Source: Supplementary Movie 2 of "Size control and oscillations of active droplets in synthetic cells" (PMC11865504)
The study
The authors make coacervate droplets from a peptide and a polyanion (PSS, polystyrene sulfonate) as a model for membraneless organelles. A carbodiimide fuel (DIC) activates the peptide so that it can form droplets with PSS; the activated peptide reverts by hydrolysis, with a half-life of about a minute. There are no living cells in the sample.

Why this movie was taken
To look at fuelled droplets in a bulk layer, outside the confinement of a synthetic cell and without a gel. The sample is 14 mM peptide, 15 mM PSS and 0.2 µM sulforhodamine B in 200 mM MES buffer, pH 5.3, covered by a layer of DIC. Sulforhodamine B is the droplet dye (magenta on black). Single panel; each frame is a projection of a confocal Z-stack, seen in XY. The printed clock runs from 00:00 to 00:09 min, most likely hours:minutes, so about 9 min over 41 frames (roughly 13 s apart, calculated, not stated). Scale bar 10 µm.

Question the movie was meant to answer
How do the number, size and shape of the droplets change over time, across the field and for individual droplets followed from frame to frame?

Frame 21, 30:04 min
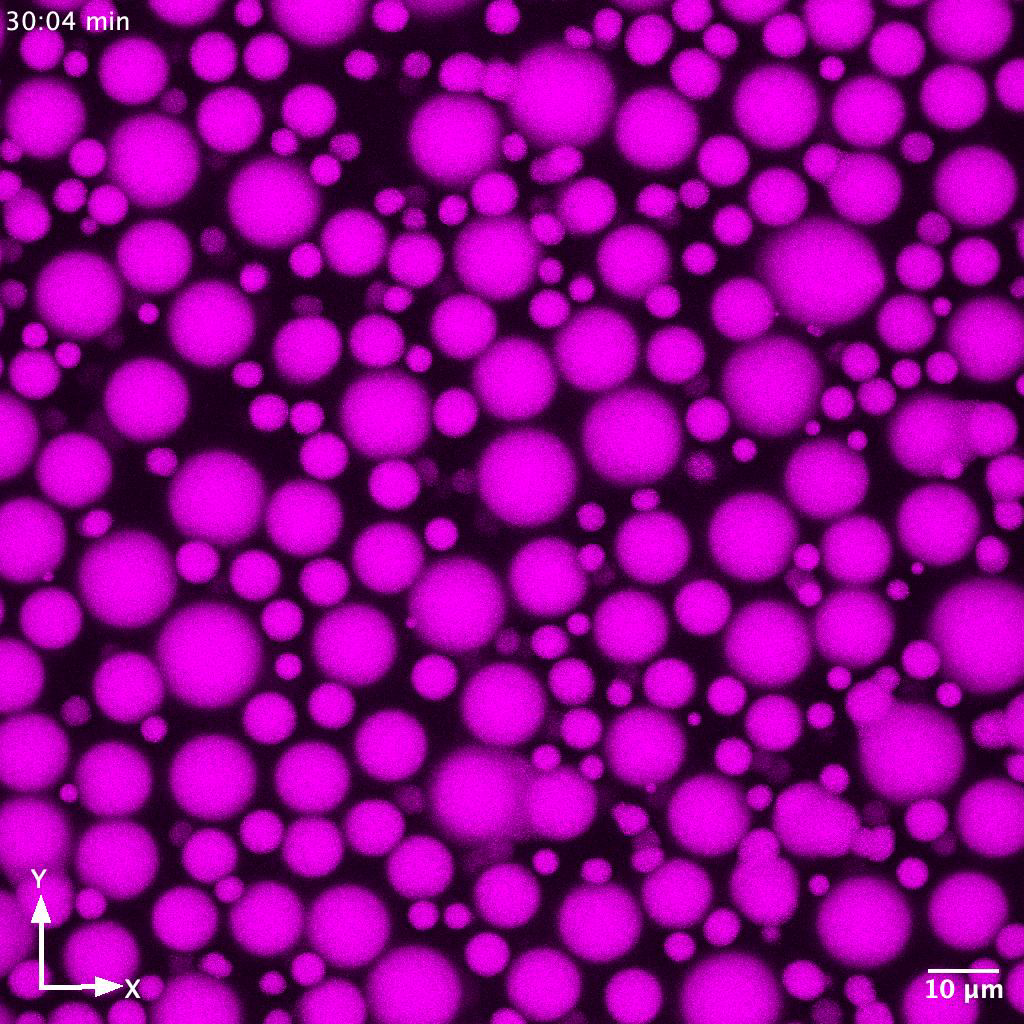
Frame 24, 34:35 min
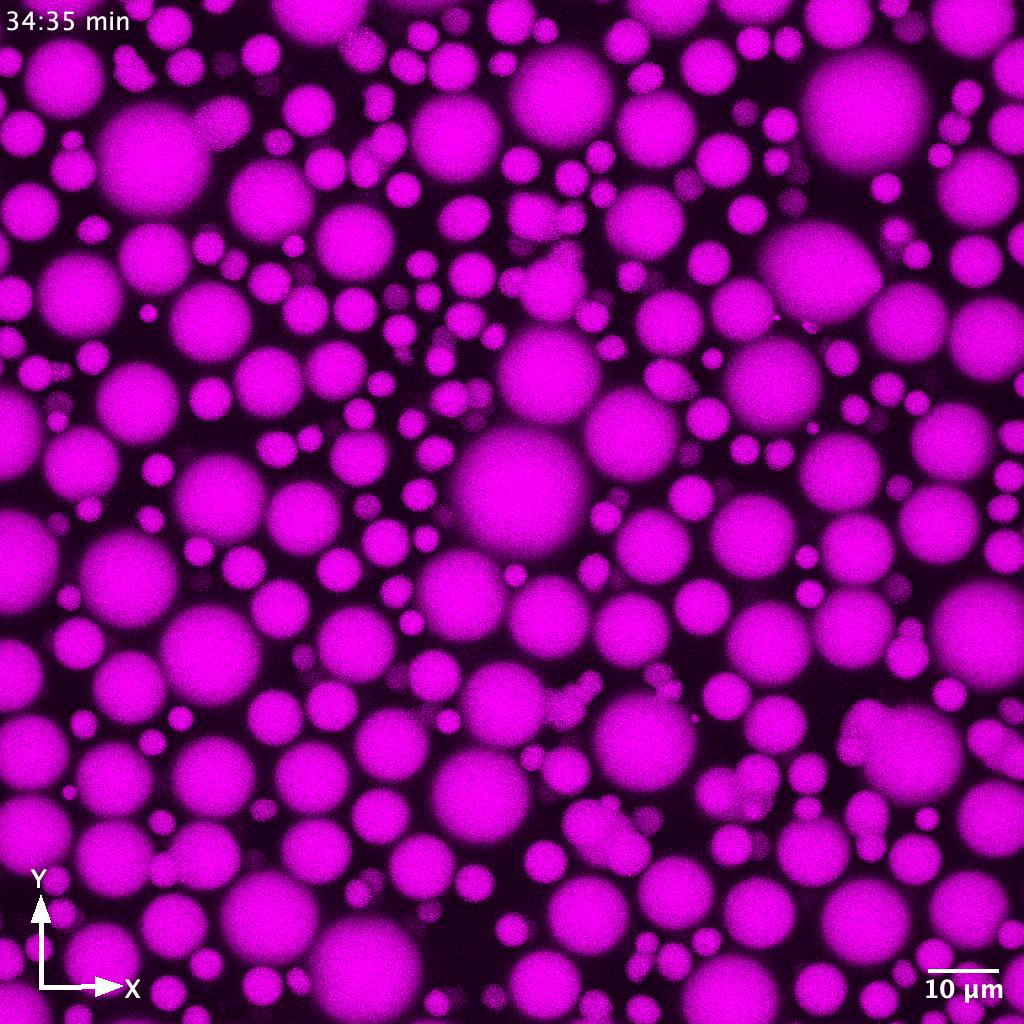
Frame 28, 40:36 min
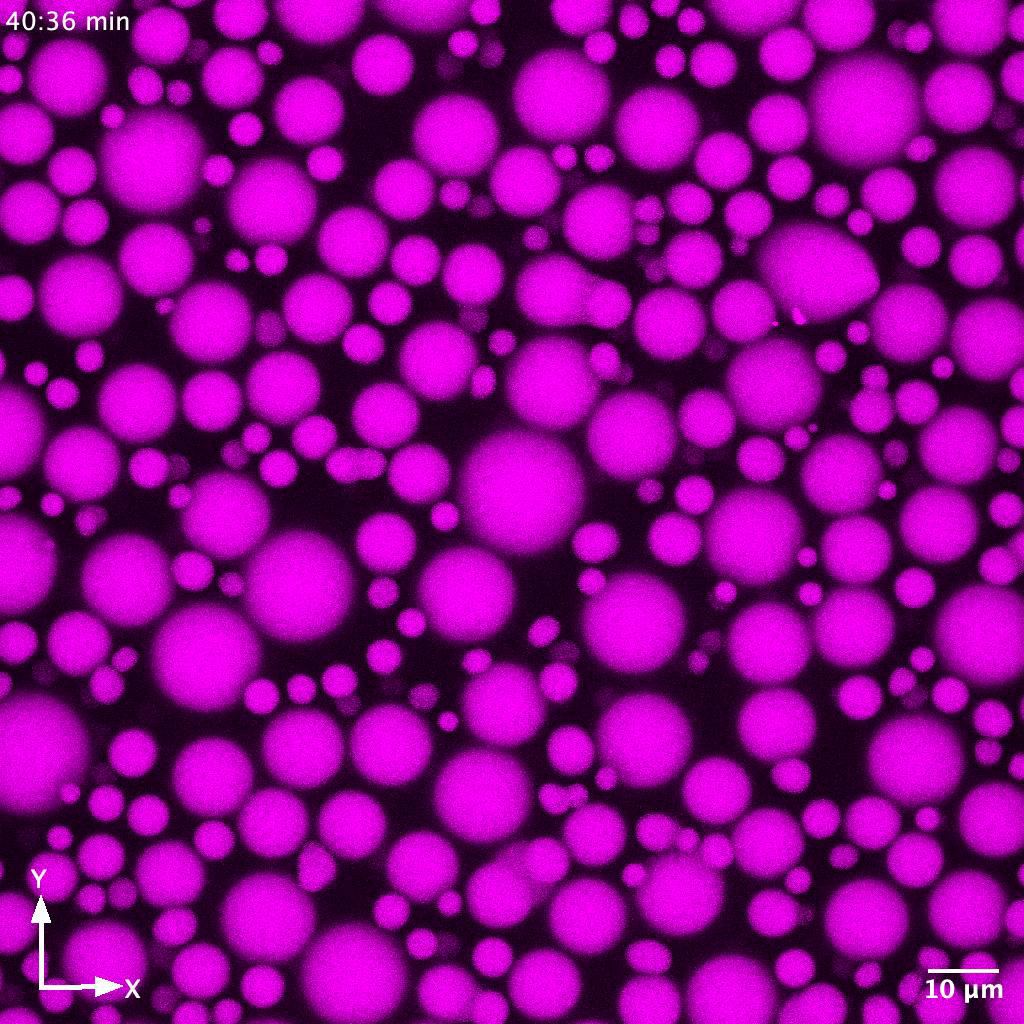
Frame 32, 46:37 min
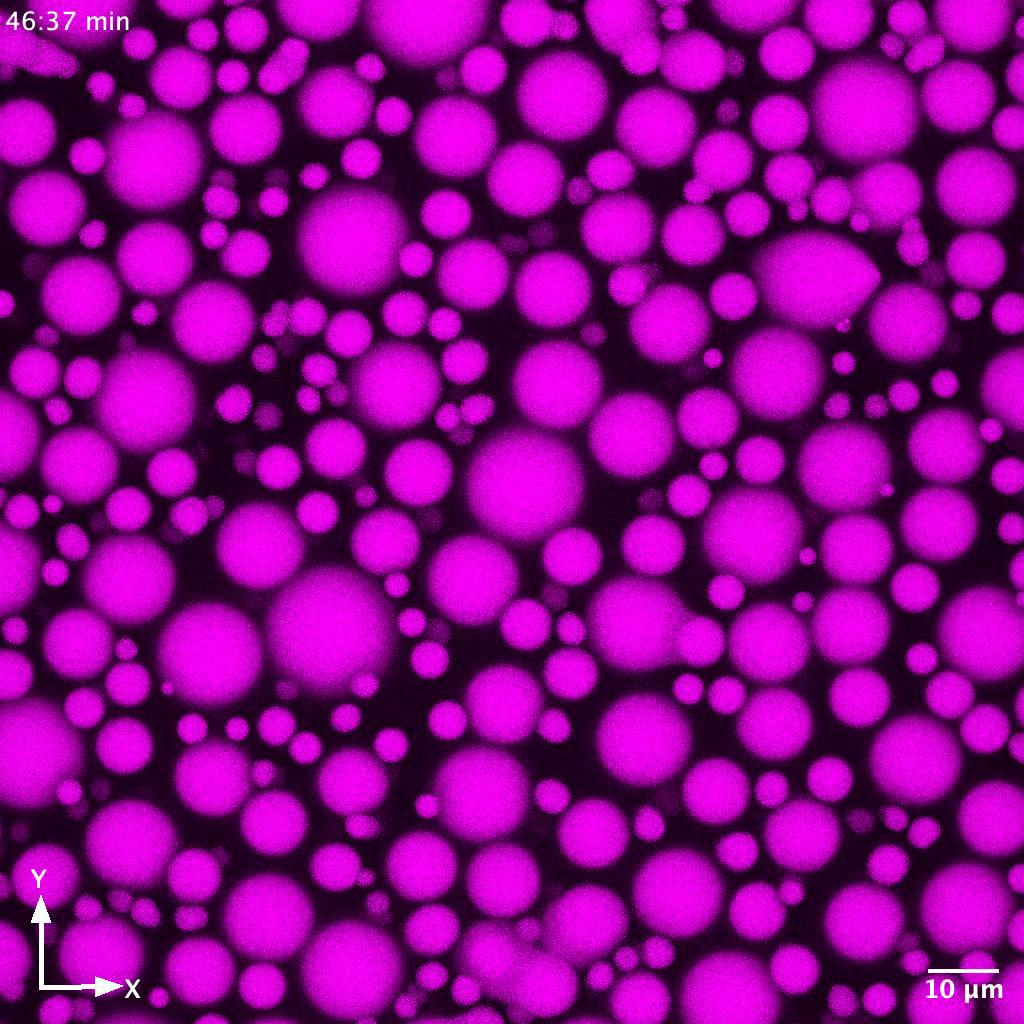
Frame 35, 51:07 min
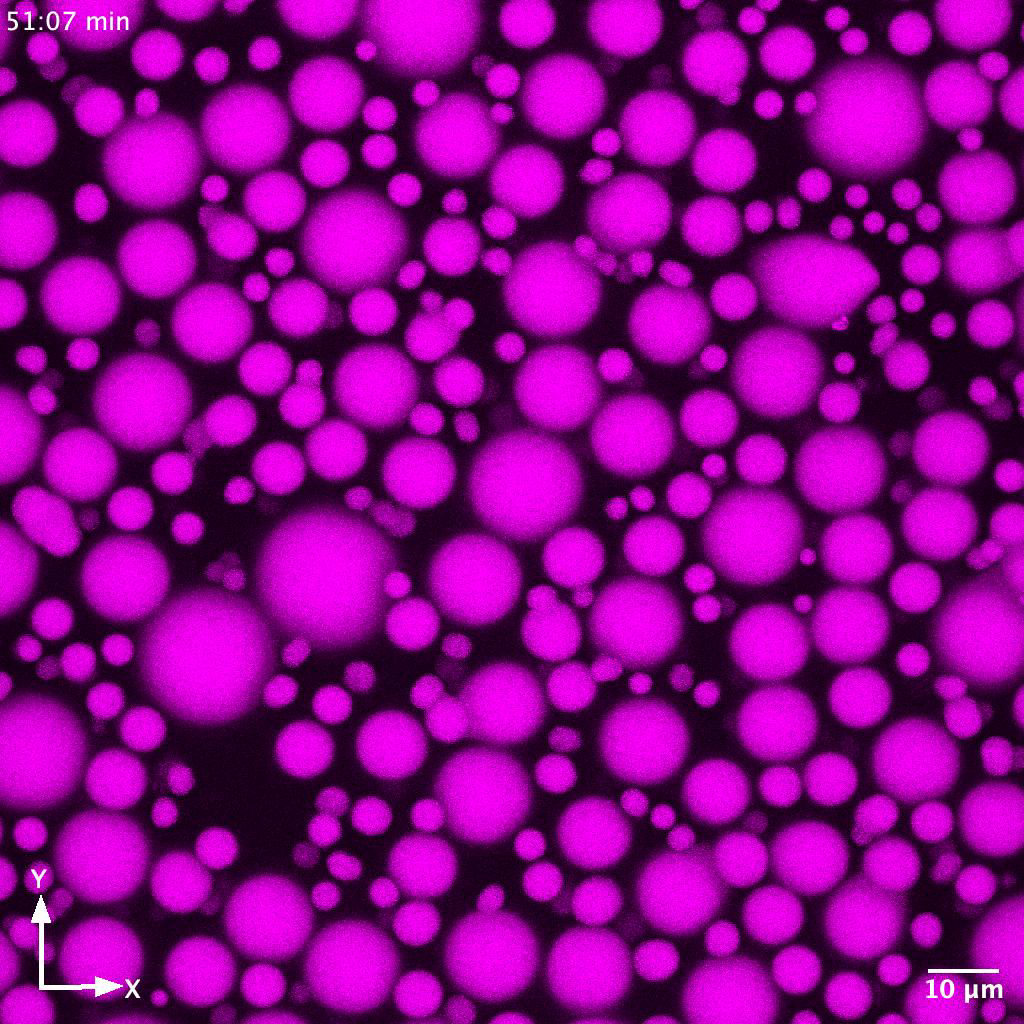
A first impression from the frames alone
Shrinking neighbours appear to move closer together and stay side by side without fusing. Seen, by rough reading of droplet centres in the close-ups: the giant and the droplet above it go from about 17 µm apart to about 13.5-14 µm apart while both shrink, so their rims stay close together instead of a gap opening. The neighbours to the right and below also end up somewhat nearer, although the tapered body's tip and other landmarks stay put. The group nevertheless does not fuse for about 20 min. The earlier notes followed width but not spacing. Possible causes, all inference: weak adhesion or a slowly draining film between droplets, attraction through shared chemical gradients or the flows they drive, or passive pushing by surrounding droplets. The left-hand giants (frames 35-39) may show a weaker version.

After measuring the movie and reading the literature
Some touching droplets close up while shrinking
In one movie of chemically fuelled liquid droplets, 4 of 9 long-followed pairs that nearly touched moved clearly closer as they shrank, including two central pairs that stayed rim to rim for about 20 minutes without merging, while the other five did not and the cause is untested.

Against the claim first: of nine long-followed near-contact pairs that shrank by more than 0.5 µm in summed radius, four closed by more than 0.5 µm and five did not; without the central trio it is two of seven. The behaviour is real in places but not general, and tests that could name its cause (full-depth gaps, tracer flow, faster frames, an ungelled passive control) cannot be run on this material.

The clock reads minutes and seconds: 90 s per frame, about 60 min in all, as Supp. Fig. 5 confirms. Frames 22-36 span 21 min.

What is seen. The central giant and the droplet above it go from 17.6 to 13.9 µm apart while their summed radii fall from 16.7 to 13.2 µm; the upper and right droplets do likewise. Drift is below a pixel. Of the four central pairs, all four centre distances fall and three gaps do not widen; the giant-right gap doubles, from 1.6 to 3.4 µm. The constant gap holds at low thresholds only, so true contact is unresolved. The left giants close from 1.9 to 0.9 µm and have fused by frame 40, so they are not a weaker version.

Across the field, with the trio excluded, 74% of 23 near-contact shrinking pairs approach in 3 min windows, against 52% of 96 pairs further apart (p=0.016, uncorrected, pairs sharing droplets), recovering about 45% of the lost width. In 9 min windows the slope near contact is about 1, but without the trio its interval includes zero; beyond 2.2 µm it is near zero. When both droplets have free space behind them the difference weakens (p=0.064) and mean closure is nearly equal near and far.

What is inferred. A weak short-range hold competing with drag or pinning is my leading reading (about 40%). Pushing by the crowded, settling layer is close behind (about 35%): the upper droplet had 6-10 µm free behind it at frame 22, but something lay 0.8 µm behind it by frame 23. Gradient-driven attraction (about 15%) is known in enzyme droplets that swim together; here direction shows no clear alignment.

No other opened movie tests it: two are gels, one has a curved floor. In Fig. 3, Supp. Fig. 5 and the passages read, the paper reports shrinkage and fusion but no spacing. What remains new is small: in one movie, some near-contact fuelled droplets close up as they shrink.

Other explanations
1. Pushing or load from settling, growing and fusing neighbours, about 35%. FOR: crowded layer; growing contact pairs are pushed apart (mean +0.57 µm, 7 windows); space behind the upper droplet is mostly 1-3 µm after f23; mean closure with free backs is nearly the same near and far; touching pairs may be touching because they are loaded. AGAINST: shrinkers beyond 2.2 µm in the same crowd have median change in d near 0.
2. Attraction through chemical gradients or Marangoni flow, about 15%. FOR: known in urease-BSA droplets; left giants close a 1.9 µm gap and fuse; weak positive slope at 1.6-2.2 µm; fast movers lean slightly towards a size-weighted field (cosine 0.18±0.09, n=52), though several are fusion jumps. AGAINST: no alignment for slower movers (-0.01 to 0.07); no average approach beyond 2.2 µm.
3. Chance mix of mobile and pinned droplets, about 10%. FOR: 2 of 7 closers outside the trio. AGAINST: a check.
4. Drift or fitting artefact, <5% for the approach: drift <1 px against moves of about 10-23 px and centres agree across thresholds. The constant gap does depend on threshold.

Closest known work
Nearest: PMC11082165 (opened at passages). Urease-loaded BSA droplets swim toward each other and fuse; on stickier surfaces they stay pinned. Same: chemically active droplets approach, and floor adhesion matters. Differs: about µm/s and long range there; about 0.2 µm/min at near contact and in step with shrinkage here.
PMC9400878 (opened at passages): fuelled peptide coacervates; fusion slows with more fuel; shrink rate scales with volume. No pair spacing in the passages seen.
PMC11865504 (source, opened): shrinkage and fusion.
PMC13725418 (search opening only): oil droplets glued by protein nanoparticles. PMC13001102 (search opening only): coacervates stabilised by divalent salts.
Left as new: in one movie, a minority of near-contact fuelled droplets (4 of 9 pairs) closing up as they shrink.

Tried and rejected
Drift rejected. Threshold test: centres robust, constant gap not. General inward flow: most droplets static, scattered movers. Motion toward large neighbours: no clear alignment. Early correlations of 0.95 (20 contact windows), 0.94 and 0.82 without trio come from overlapping windows of few pairs; not relied on. Line profiles: the dip keeps or loses depth in the central pairs (minimum 106-114; 107-132) but deepens in 78-79 (112 to 72) and 53-73 (97 to 36). The 53-73 pair began at gap 1.27 and separated as R fell 2.31 with d changing -0.10. Gel control too sparse. Several tests were run with no correction for multiple testing.

